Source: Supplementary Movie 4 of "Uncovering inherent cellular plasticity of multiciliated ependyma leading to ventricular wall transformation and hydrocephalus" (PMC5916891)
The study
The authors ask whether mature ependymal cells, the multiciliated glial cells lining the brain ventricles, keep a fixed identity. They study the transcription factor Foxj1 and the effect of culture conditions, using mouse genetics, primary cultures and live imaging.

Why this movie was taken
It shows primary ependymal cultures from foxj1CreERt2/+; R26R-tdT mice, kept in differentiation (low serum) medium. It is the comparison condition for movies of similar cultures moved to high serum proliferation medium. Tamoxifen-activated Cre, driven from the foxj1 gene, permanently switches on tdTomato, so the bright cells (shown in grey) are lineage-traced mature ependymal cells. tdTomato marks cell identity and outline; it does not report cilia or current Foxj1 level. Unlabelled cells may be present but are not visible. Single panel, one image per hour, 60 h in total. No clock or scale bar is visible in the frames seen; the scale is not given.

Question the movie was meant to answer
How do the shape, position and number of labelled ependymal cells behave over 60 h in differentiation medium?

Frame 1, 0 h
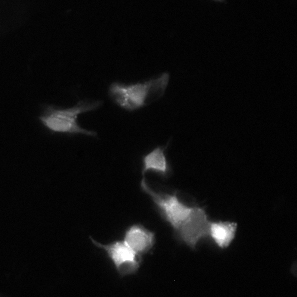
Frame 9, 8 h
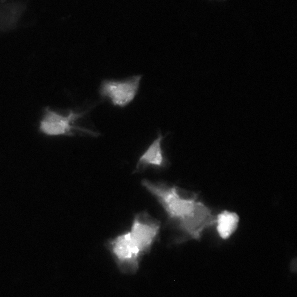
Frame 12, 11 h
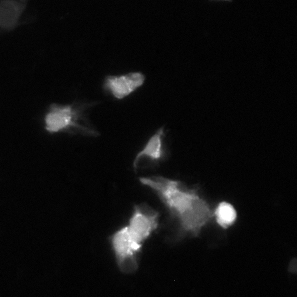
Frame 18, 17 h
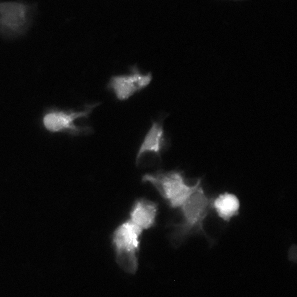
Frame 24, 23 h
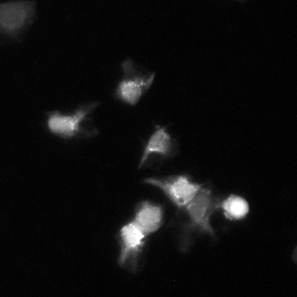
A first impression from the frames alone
Process tips stay at fixed points for many hours while the somata swing about them. Seen: comparing sheets, the brighter chain cell's tail tip stays within a few pixels of one place from 0 to 60 h, allowing for the brief stage jump near 36-37 h. Its soma moves from one side of that tip to the other, so the tail's direction swings by roughly 50 degrees (by eye). The two-armed cell's upper arm tip lies at nearly the same place at 0, 20, 52 and 60 h, although it reached further between about 29 and 50 h. The lower pair's leg tip is also nearly fixed from about 43 to 60 h. The notes report fixed tips only over short intervals. Inference: these cells may have a few very long-lived anchors (focal or matrix adhesions, or attachment to a stationary hidden cell) with mobile bodies, a tethered-pivot behaviour that is neither migration nor a static epithelium. The fixed tips also argue that much of the shared body movement is real rather than stage drift.

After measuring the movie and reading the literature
Cell bodies move while process tips stay put
In one low-serum culture, the ends of three thin extensions of brain ependymal cells stayed at almost the same spot for 9 to 24 hours at a stretch, while the cell bodies drifted and swung about together with a faint, unevenly moving background that is probably unlabelled neighbouring cells.

What cannot be tested comes first: the movie has no adhesion marker, no view of unlabelled cells and no mark on the glass. The cause of anchorage is therefore open, and the claim covers three tips in one field.

Those three tips do stay put. The brighter chain cell's tail ends within 5 px of one spot in 51 of 60 frames, while its soma travels about 34 px and the tail swings 47 degrees. Tip scatter is 0.7 px in frames 18-35 and 1.3 px in 37-60; soma scatter is 2.3 and 8.0 px. The lower pair's leg holds to 1.3 px over frames 43-60, straightening as the body leaves. The upper arm holds in frames 13-30 and 52-60, but is hidden by another cell in between. The tail slips several pixels around frames 12-16. Long-lived thin tips are a minority: 2 or 3 of about 80 sites last 15 h or more.

Drift was the main worry. The faint background, registered with labelled cells masked, moves; left and right halves differ, and disjoint frame pairs agree on the difference (r about 0.7). One rigid translation does not fit, though rotation was not fitted. Near each tip the background moves 2.3-4.4 px per 3 h while the tip moves 1.3-1.6 px, with slopes near zero except 0.42 for the arm in x. Most somata do move with the background, though the lower pair's late vertical motion does not. At the shared jump of frames 36-37 the tail tip moves too, so the method sees field motion. An earlier, uncleaned fit did show the tail tip following the background; it contained known tracking errors.

The paper's Supplementary Fig. 9a shows that such cultures hold many unlabelled cells around each labelled one. The simplest reading is that this layer carries the labelled somata while a few tips are held below or between cells. That is inference; active crawling with an unreleased rear remains possible.

High-serum Movie 5 has fewer long-lived thin tips (0-2 of about 850 sites), but cells there branch heavily, so the contrast is only suggestive.

The passages, Figs 6-7 and Supplementary Figs 8-10 that I examined do not report it. The nearest known case is zebrafish neurons pushed away from anchored axon tips (PMC5561127); retraction fibres offer a mechanism (PMC10920918). This is a modest new case of a known kind. Imaging the unlabelled layer with an integrin marker and cutting the tail would decide it.

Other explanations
1) Stage drift explains body motion: 10%. For: frames 36-37 are a shared jump. Against: tips do not follow local background in ordinary hours, and the two halves differ reproducibly. Field rotation was not separately excluded. 2) Tips held by stationary hidden cells or cell contacts, not matrix: 30%, compatible with anchorage. For: confluent unlabelled neighbours in Supp. Fig. 9a; the arm reaches the top cell in frames 31-50. Against: the visible background moves. 3) Tips lost and re-formed near the same site between frames: 10%. For: hourly sampling, tail excursion at 12-16, arm unseen at 36-50. Against: about 1 px scatter in every frame of 18-35 (tail) and 43-60 (leg). 4) Selection of a few fixed tips from many moving ones: real, and limits the claim to these three (a check census). 5) Somata crawl actively with unreleased rears: 30%. For: low-pair y motion in 43-59 does not follow the background (slope -0.32). Against: other somata mostly co-move with it.

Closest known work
Nearest opened: PMC5561127 (passages): zebrafish olfactory neurons whose bodies are passively displaced away from axon tips anchored on the brain surface. Same: anchored tip, body moved by surroundings. Different: neurons, embryo, one-way displacement, shown by laser tests. Left as new: three instances in cultured mature ependymal cells, with back-and-forth body motion, and no mechanism test. PMC10920918 (opened, passages): integrin-anchored retraction fibres; adhesion networks stable over 3 h, also found in primary astrocytes; no soma pivoting. PMC3522601 (opened, passages): Schwann cells; trailing process retracts as soma moves, multipolar cells move tips while the soma moves slowly, the reverse. PMC8257581 (abstract opening only): long-lived substrate footprints guide cells. PMC7075903 (abstract opening only): correlated motion in confluent layers. Searches found no report in ependymal cells; that does not prove absence.

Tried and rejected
Extreme-pixel tip finder took in neighbours; replaced by ridge tracing, whose first version failed on the tail in frames 54-60. Arm values in frames 36-50 and leg values before 42 discarded. Tail frames 5, 11 and 36 left out of slopes (first two tracker errors, third a field jump). A slope fit with the noisier threshold-18 tail trace and without those exclusions gave tail 0.95 x, 0.58 y, opposite to my reading; I attribute it to these tracking errors, and the cleaned and local fits give 0.2-0.4 and 0.1-0.2. Movie 5 background registration gave near-zero shifts but did not mask its hot pixels, so it is not used. First census (8 of 457 v 1 of 2190) counted ends on cell bodies; replaced by a check. Whole-image phase correlation follows the cells and cannot separate drift.

